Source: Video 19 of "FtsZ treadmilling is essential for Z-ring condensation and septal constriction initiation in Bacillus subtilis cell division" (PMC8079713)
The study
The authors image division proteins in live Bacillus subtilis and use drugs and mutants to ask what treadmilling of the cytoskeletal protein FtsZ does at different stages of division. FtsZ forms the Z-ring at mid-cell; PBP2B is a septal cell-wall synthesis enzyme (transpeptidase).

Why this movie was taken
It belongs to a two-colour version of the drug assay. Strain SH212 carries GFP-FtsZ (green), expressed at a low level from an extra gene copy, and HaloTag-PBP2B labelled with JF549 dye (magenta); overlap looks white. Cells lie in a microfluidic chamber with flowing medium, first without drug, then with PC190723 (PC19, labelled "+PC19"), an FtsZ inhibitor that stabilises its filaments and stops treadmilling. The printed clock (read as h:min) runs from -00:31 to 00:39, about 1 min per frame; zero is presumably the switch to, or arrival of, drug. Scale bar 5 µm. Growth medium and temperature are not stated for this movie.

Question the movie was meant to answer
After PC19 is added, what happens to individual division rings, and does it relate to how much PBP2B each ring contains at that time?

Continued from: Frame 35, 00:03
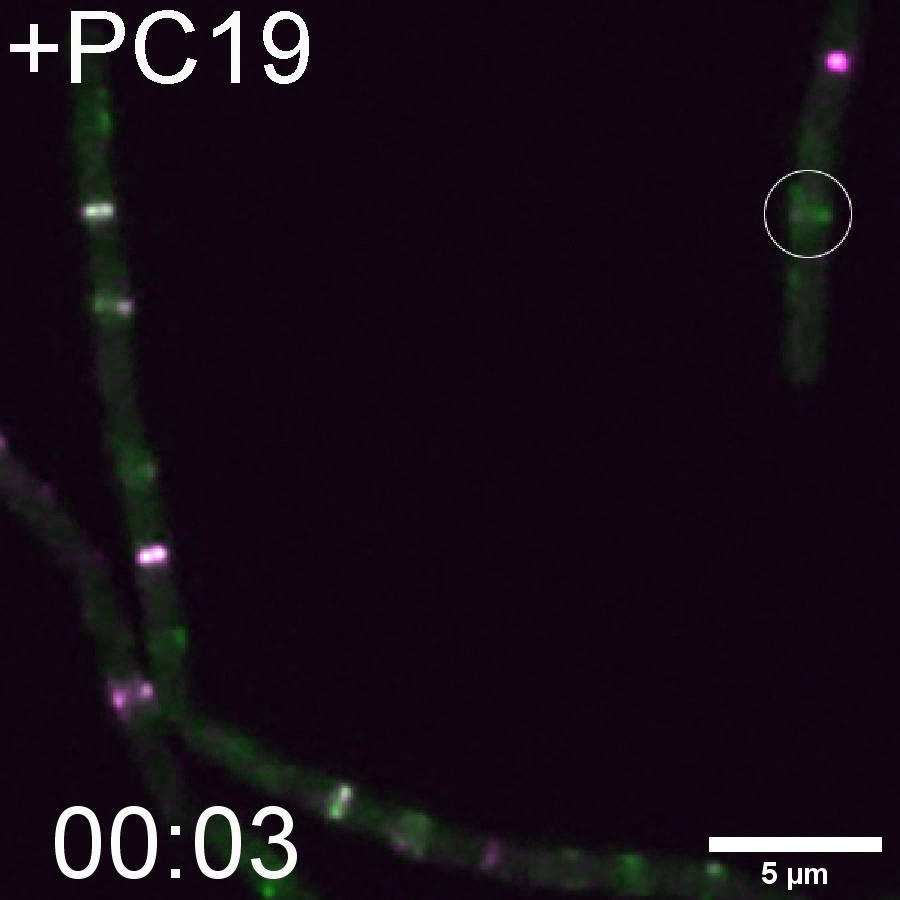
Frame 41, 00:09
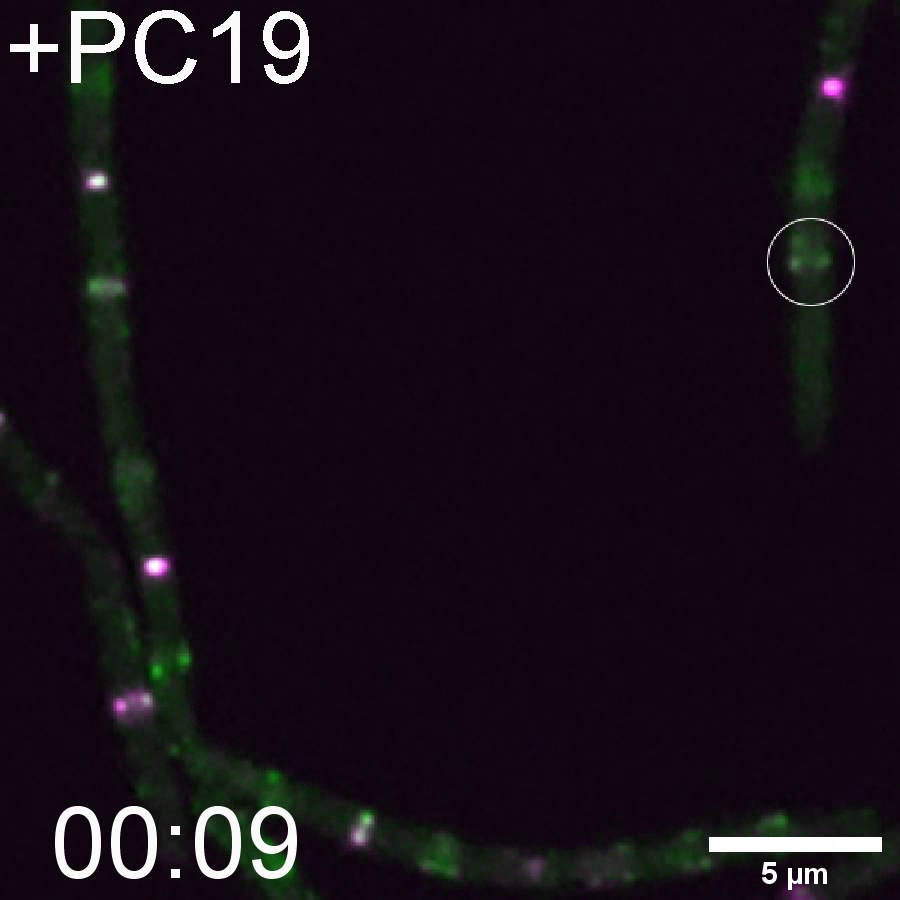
Rings that had begun constricting keep closing under PC19. In the upper chain, both the end-cell ring and the PBP2B-rich ring nearer the bend go from paired edge spots to one compact focus over about six minutes, at roughly 28 nm/min in spot separation, against 30-40 nm/min at the two septa that closed before drug. Septal synthesis can evidently continue here, as expected if treadmilling becomes dispensable once constriction starts.

Younger rings with less PBP2B narrow more slowly. The lower-chain site's edge spots draw from about 0.8 to 0.65 µm apart; the ring beyond the bend narrows slightly. The ring below the end-cell ring becomes a fuller band and only starts to shorten at the end.

Beside the bend, GFP-FtsZ forms an oblique band, then two spots offset along the cell, without clear PBP2B; filaments are probably assembling but not aligning. In the circled cell, faint paired spots return with only a weak PBP2B spot at one edge, while broad GFP-FtsZ haze gathers toward the neighbouring septum. That cell lengthens by roughly a tenth. Elongation has slowed, from a doubling time near 21 minutes before drug to about 40, for an unknown reason, but it continues and does not explain the lack of constriction.

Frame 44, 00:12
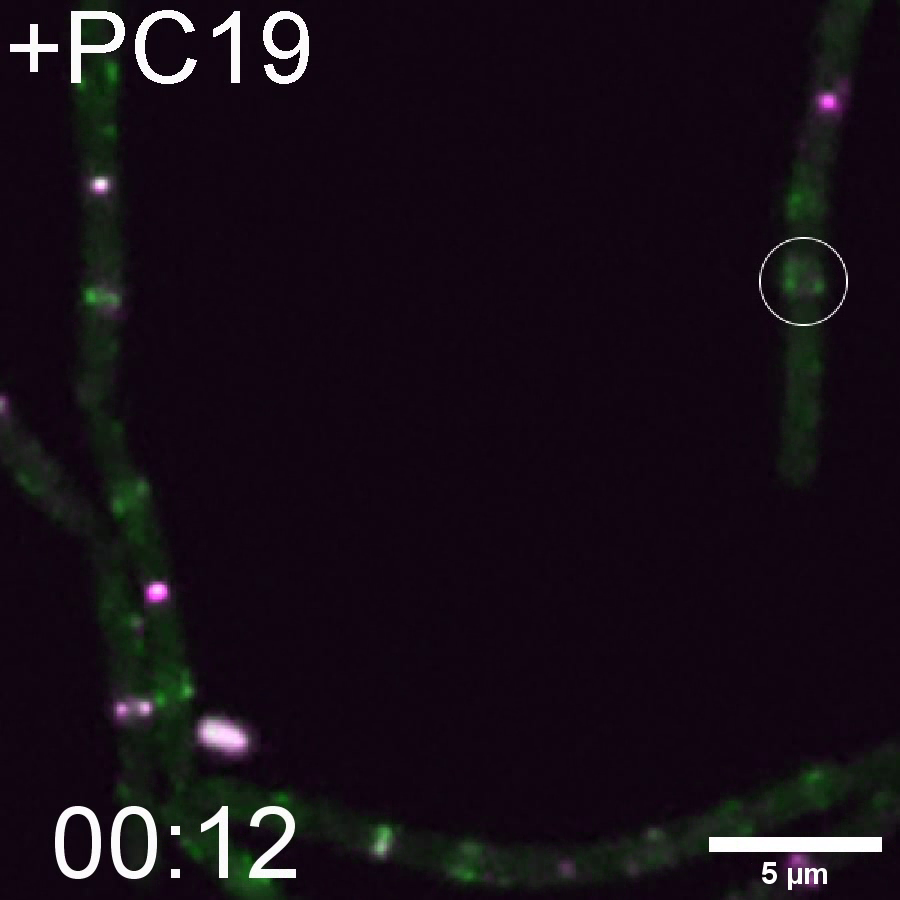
FtsZ is now leaving the constricting septum nearer the bend while PBP2B stays, the same order of departure as before drug. Over three minutes its compact focus loses GFP-FtsZ and becomes PBP2B-rich. The end-cell septum also stays compact and shrinks slightly, still holding both proteins. PC19 evidently does not block this late step, although competition from the many new FtsZ assemblies could also draw subunits away.

Those assemblies have stopped increasing in number, and none becomes a tight ring. Across the older septum, GFP-FtsZ haze breaks into spots offset along the cell; beside the bend, the offset spots persist among scattered foci. In the circled cell, FtsZ flickers from one pair of spots to a doubled, band-like patch with little PBP2B, while the cell lengthens by about 6%. This fits filaments that can nucleate but not merge.

Rings with intermediate PBP2B advance slowly. Edge spots draw closer by about 0.05 µm at the lower-chain site and somewhat more at the GFP-FtsZ-bright ring beyond the bend. The ring below the end-cell ring breaks back into uneven edge spots, loses PBP2B and does not narrow further. PBP2B presence therefore does not by itself guarantee rapid constriction.

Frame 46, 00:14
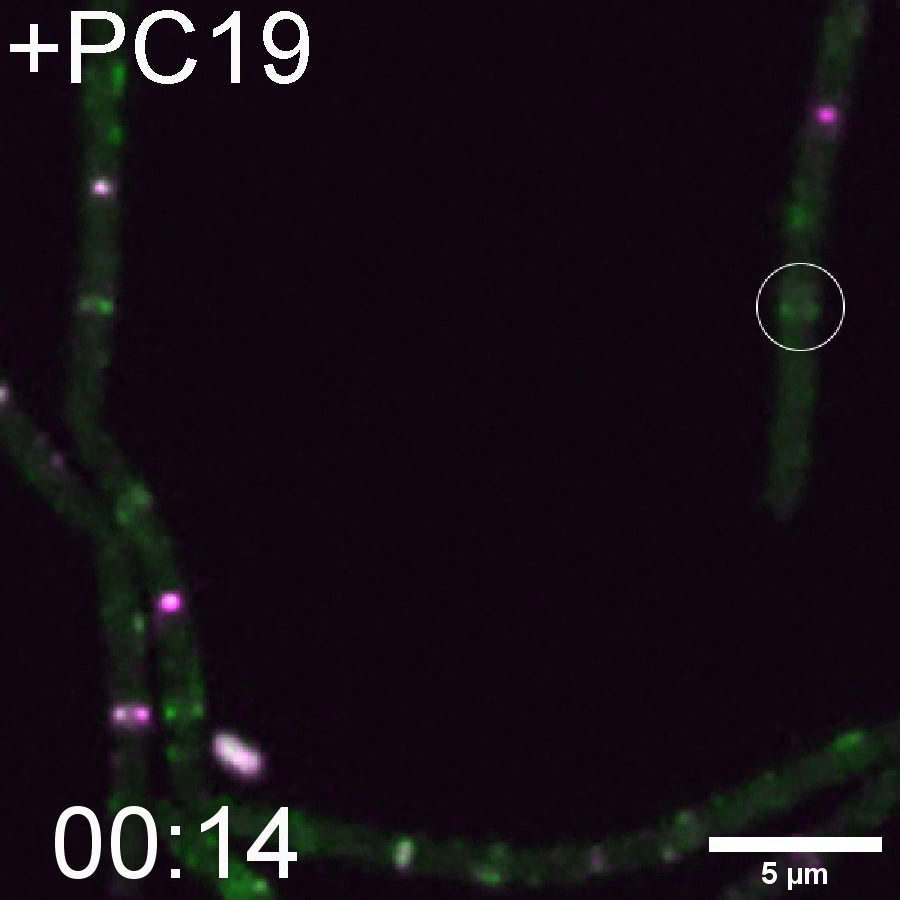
FtsZ can still line up locally under PC19, but it does not build a mature ring. Beside the bend, the oblique GFP-FtsZ assembly becomes two nearly level edge spots over two minutes, so my earlier view that these filaments fail to align was too absolute. They still lack clear PBP2B, and a separate focus lies farther along the cell. Filaments may be exchanging subunits or reattaching nearby rather than truly merging.

In the circled cell, the doubled GFP-FtsZ patch thins to weak paired spots, again without clear PBP2B, while the cell lengthens by about 5%. Condensation there remains unstable, though one such fluctuation cannot show the ring is lost.

Sites with abundant PBP2B move on. The end-cell septum's compact focus dims and holds relatively more PBP2B than GFP-FtsZ, perhaps as FtsZ starts to leave, while the septum nearer the bend stays compact and PBP2B-rich. The lower-chain ring keeps strong PBP2B, and its edge spots, now about 0.55 µm apart, continue a slow approach that has run since about 00:04. The ring beyond the bend shortens in step, keeping both proteins.

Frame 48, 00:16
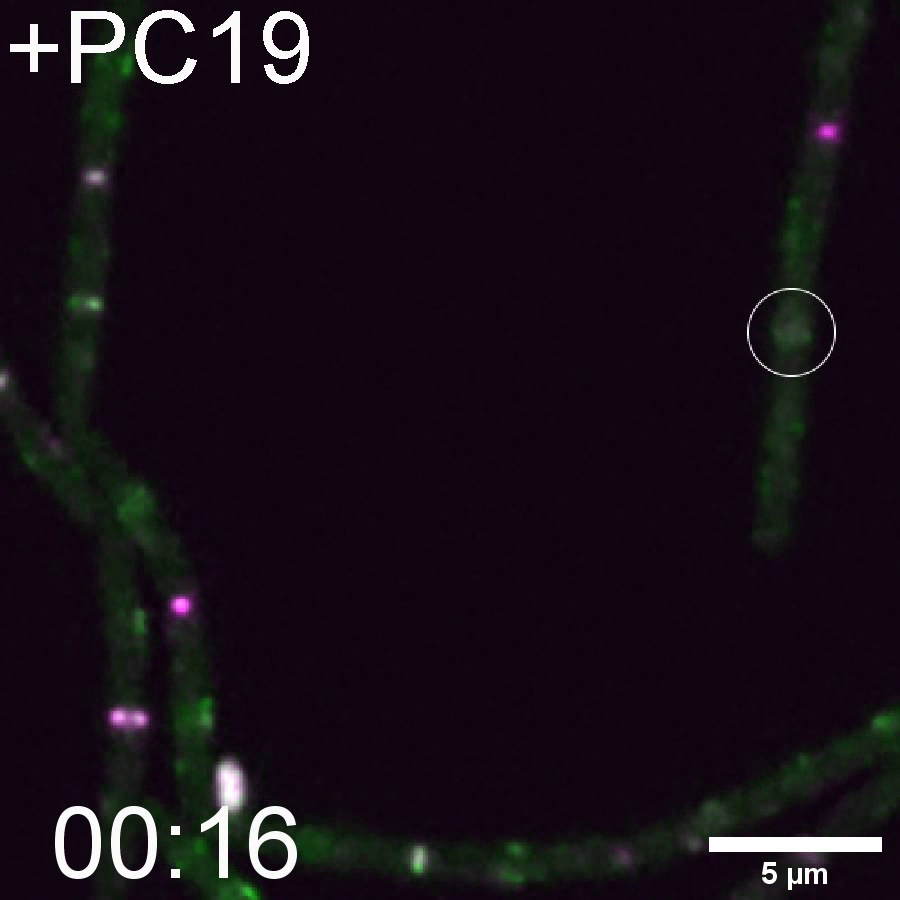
FtsZ's local alignment under PC19 is short-lived. Beside the bend, the two level GFP-FtsZ edge spots last only until 00:14. One then dissolves into haze and the other becomes a streak along a single edge, still without clear PBP2B. The lining-up I gave weight to last time was therefore probably one passing arrangement of filaments rather than progress toward a ring. In the circled cell the weak paired spots likewise blur into a broad, dim patch, while the cell lengthens by another 4 to 5%. FtsZ probably still binds membrane near mid-cell there but is not held in a narrow band, although slight defocus could blur it too.

Older sites behave differently. The end-cell septum's compact focus dims and broadens slightly, perhaps the start of protein release as at earlier finished septa. The septum nearer the bend stays compact and PBP2B-rich. The lower-chain ring becomes richer in PBP2B relative to GFP-FtsZ at both edges, suggesting maturation; its spots barely approach in these two minutes. The ring beyond the bend, with less PBP2B, has shortened to a bar with spots about 0.35 µm apart.

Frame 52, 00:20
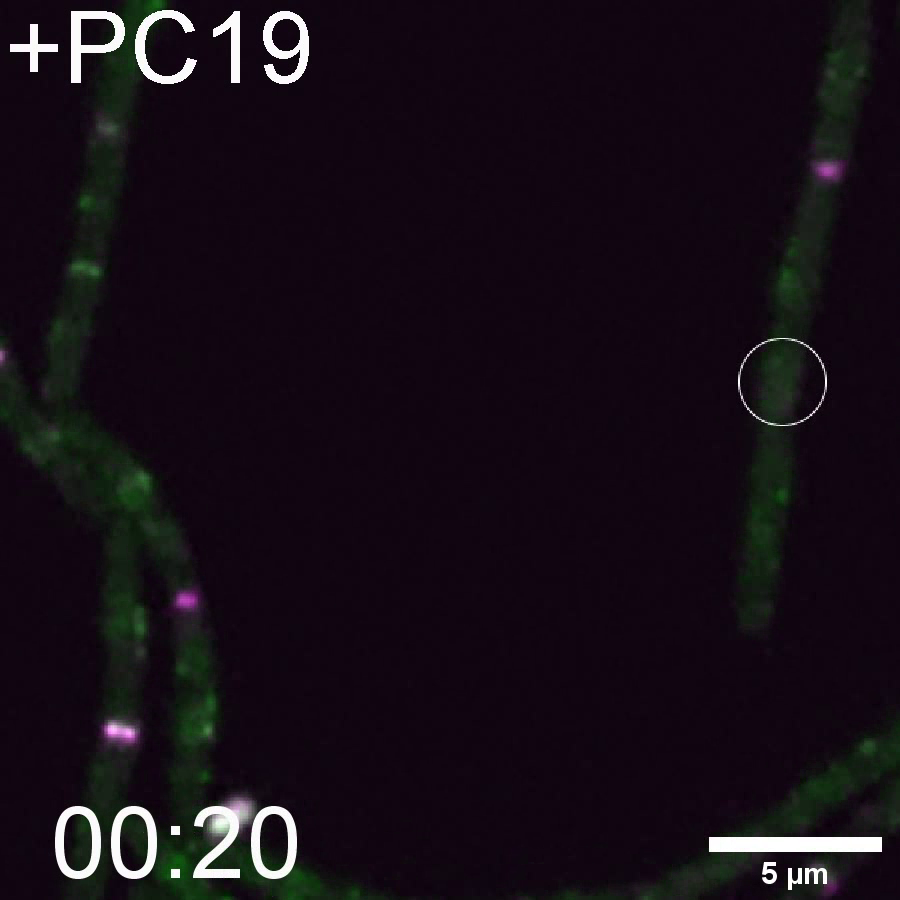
Septa that were constricting as PC19 arrived now appear to be finishing, while young FtsZ assemblies still fail to mature. The end-cell septum's proteins fade to a faint band. The PBP2B foci nearer the bend and at the circled cell's neighbouring septum stay compact until about 00:18, then dim and widen slightly, as at completed septa before drug. The lower-chain ring remains bright over the same minutes, so bleaching alone does not explain this.

The lower-chain ring's slow narrowing becomes clear: its PBP2B-rich edge spots draw from roughly 0.55 to 0.45 µm apart, with GFP-FtsZ following the same course. The ring beyond the bend is a still shorter bar, holding both proteins, when it leaves view at about 00:19, so its closure is not seen.

In the circled cell, the GFP-FtsZ patch disperses almost into the background without clear PBP2B, while the cell lengthens by about 10%. Growth therefore continues without division there. Beside the bend, FtsZ persists as scattered foci, mostly along one edge. The upper-chain ring below the end-cell septum loses most of its PBP2B overlap, yet its thin GFP-FtsZ band shortens slightly.

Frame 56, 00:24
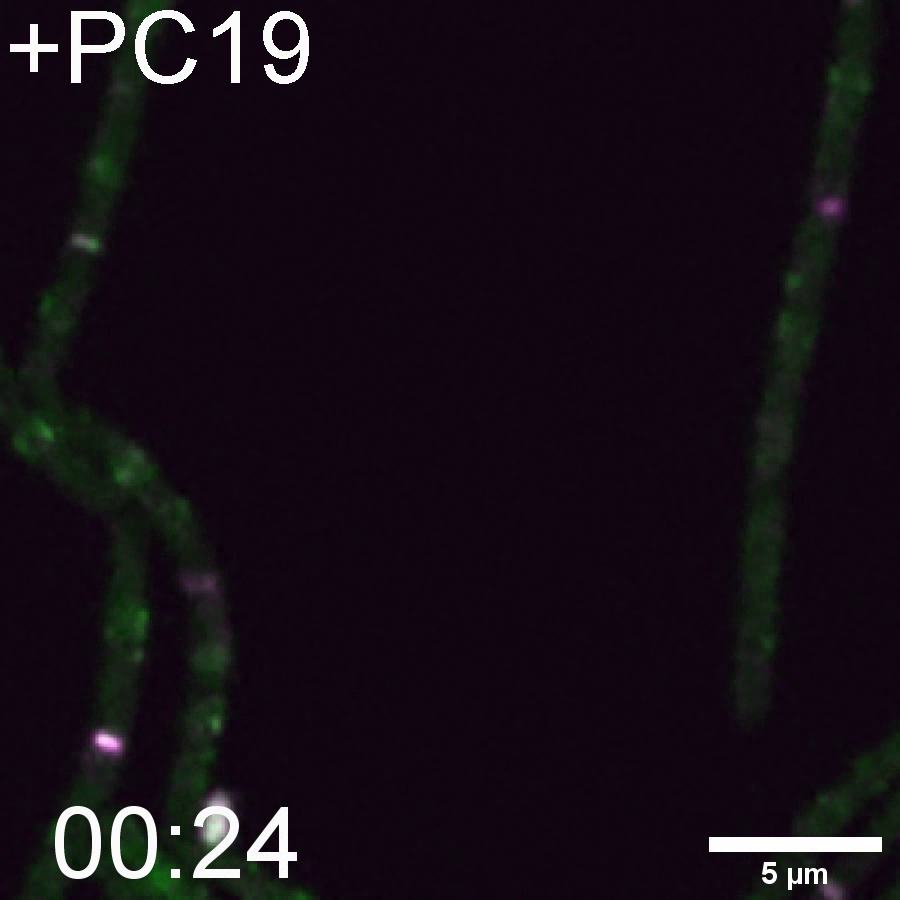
Septal synthesis continues under PC19 where PBP2B is already abundant. The lower-chain ring's paired edge spots merge into one short bar with GFP-FtsZ and PBP2B overlapping, strengthening last note's case for constriction. Near the bend, the older septum's PBP2B focus dims steadily, then after 00:23 spreads into a faint cell-wide band. Its synthases are probably dispersing at completion, as before drug. The circled cell's neighbouring septum dims more slowly and is still compact.

The circled site has no distinct ring left; the authors drop their circle after 00:21, presumably marking its loss. GFP-FtsZ remains as haze and fleeting spots without a PBP2B band, while the cell lengthens from about 13.5 to 15 µm, so growth continues without division there. Elsewhere, FtsZ persists as one-edge foci that do not form rings.

The slow upper-chain ring regains PBP2B overlap by 00:23-00:24, so its earlier loss was not lasting. Its band is now clearly shorter than when drug arrived, with edge spots under 0.4 µm apart instead of about 0.6, so it is probably constricting slowly.

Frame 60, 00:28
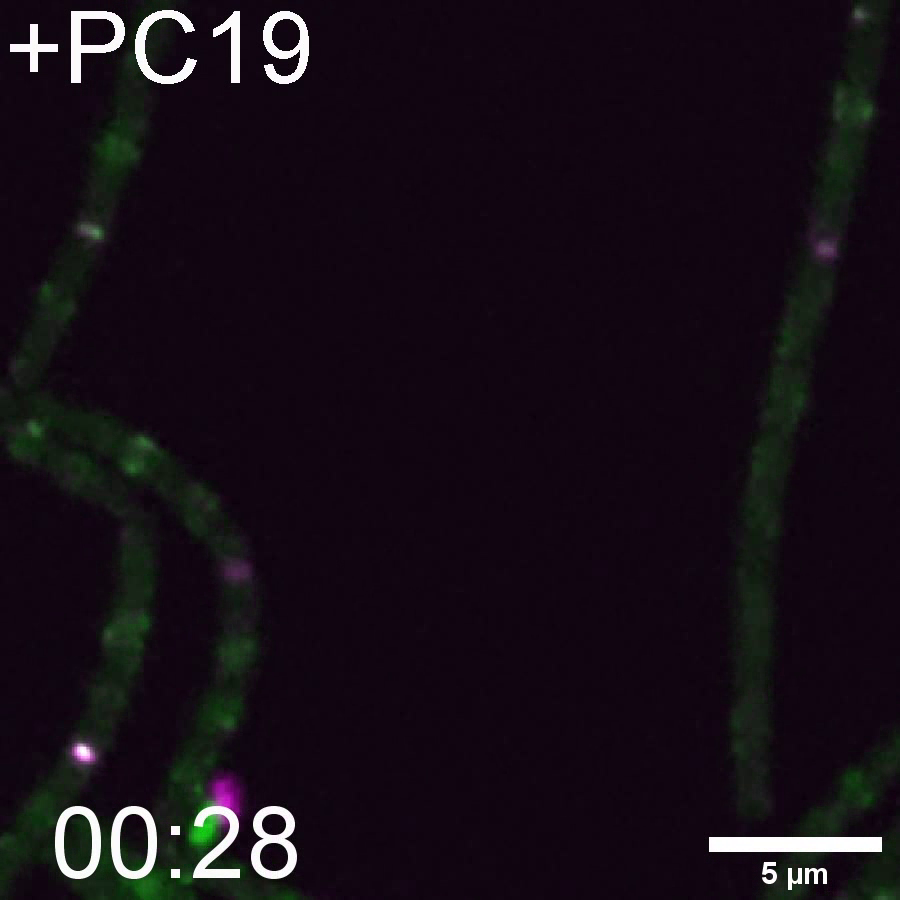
PBP2B-rich septa keep closing under PC19, while FtsZ without PBP2B persists but does not constrict. In the lower chain, the short bar tightens over about two minutes into a compact focus and stays that way. GFP-FtsZ and PBP2B end at almost the same width; PBP2B looks slightly wider, but its signal is at the display maximum, so a separate FtsZ leading edge cannot be read. Synthesis appears to drive closure without treadmilling.

The upper chain's slow ring retains PBP2B, and its short band keeps shrinking a little, in line with its gradual narrowing so far, although each step is near the resolution limit.

In the formerly circled cell, GFP-FtsZ is only haze while length rises from about 15 to 16.5 µm, so elongation continues without division. Its neighbouring septum's PBP2B flickers, then ends dimmer, probably nearing release. Beyond that septum, GFP-FtsZ holds a broad band with edge spots but no clear PBP2B. Stable FtsZ accumulation alone therefore does not amount to a mature ring.

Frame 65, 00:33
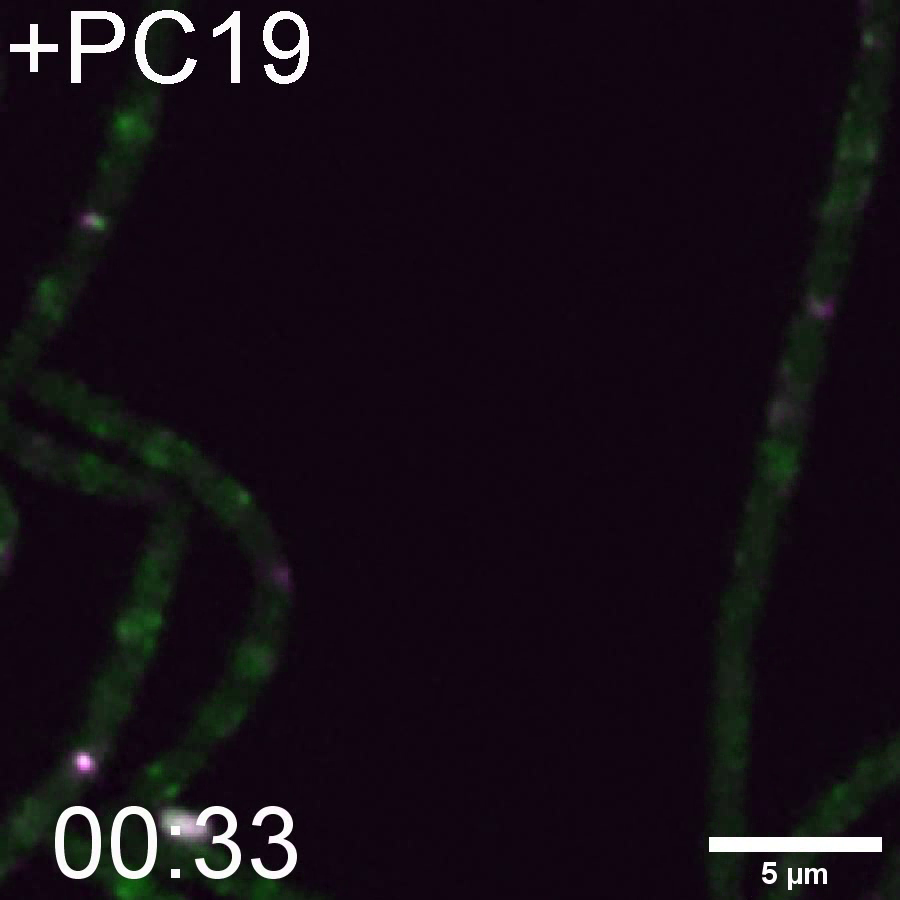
Where PBP2B is established, septal synthesis closes the wall under PC19. The upper chain's slow ring shortens from a bar to a compact GFP-FtsZ and PBP2B focus between 00:30 and 00:33, the end of a gradual narrowing that began around 00:09, so it looks like real constriction. The lower chain's septum stays compact while GFP-FtsZ weakens relative to PBP2B, suggesting FtsZ is starting to leave first. The older septum on the curve loses more PBP2B, probably by release.

I expected the circled cell's neighbouring septum to release PBP2B soon, but its small focus still flickers on. Beyond it, the GFP-FtsZ band I called stable loosens into haze and weak bands, so I overstated its stability.

The formerly circled cell extends out of view at over 17 µm without dividing. GFP-FtsZ gathers there about 4 µm from the septum, perhaps a new quarter-position attempt. Diffuse PBP2B lies nearby rather than in a shared band, as if FtsZ cannot organise it into a working ring.

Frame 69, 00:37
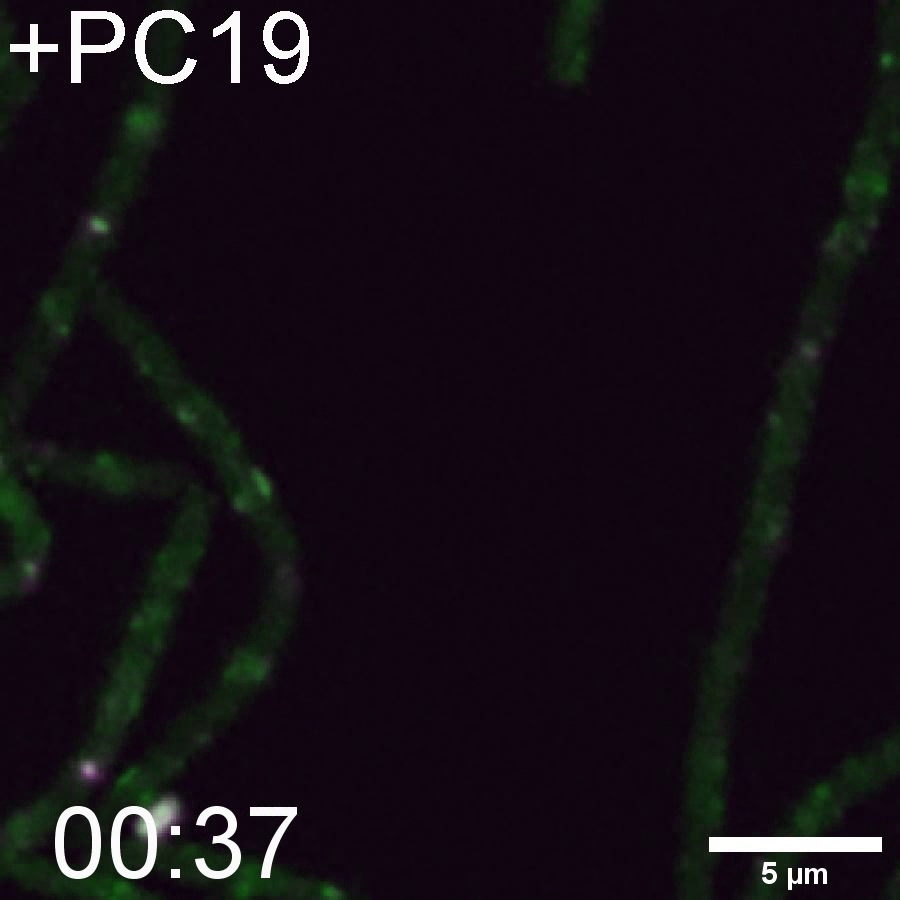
PC19-treated FtsZ keeps assembling and dispersing without building rings, while septa rich in PBP2B move toward completion. The lower chain's compact septum stays bright until 00:35, then loses both labels without widening, probably the beginning of protein release. The older septum on the curve fades to diffuse, cell-wide PBP2B, as expected after closure. The circled cell's neighbouring septum also dims to a weak focus, so the release I anticipated is probably under way. The upper chain's late-closing ring stays compact with both proteins, so its completion is not yet shown.

In the formerly circled cell, the GFP-FtsZ accumulation I suggested was a quarter-position attempt disperses by about 00:35, leaving no ring. A paired assembly in the straight cell after the bend likewise thins away. On the curved chain, by contrast, filaments lengthen into a streak along one edge with a spot opposite, but without clear PBP2B. FtsZ can evidently still polymerise and gather locally, but these sites do not constrict.

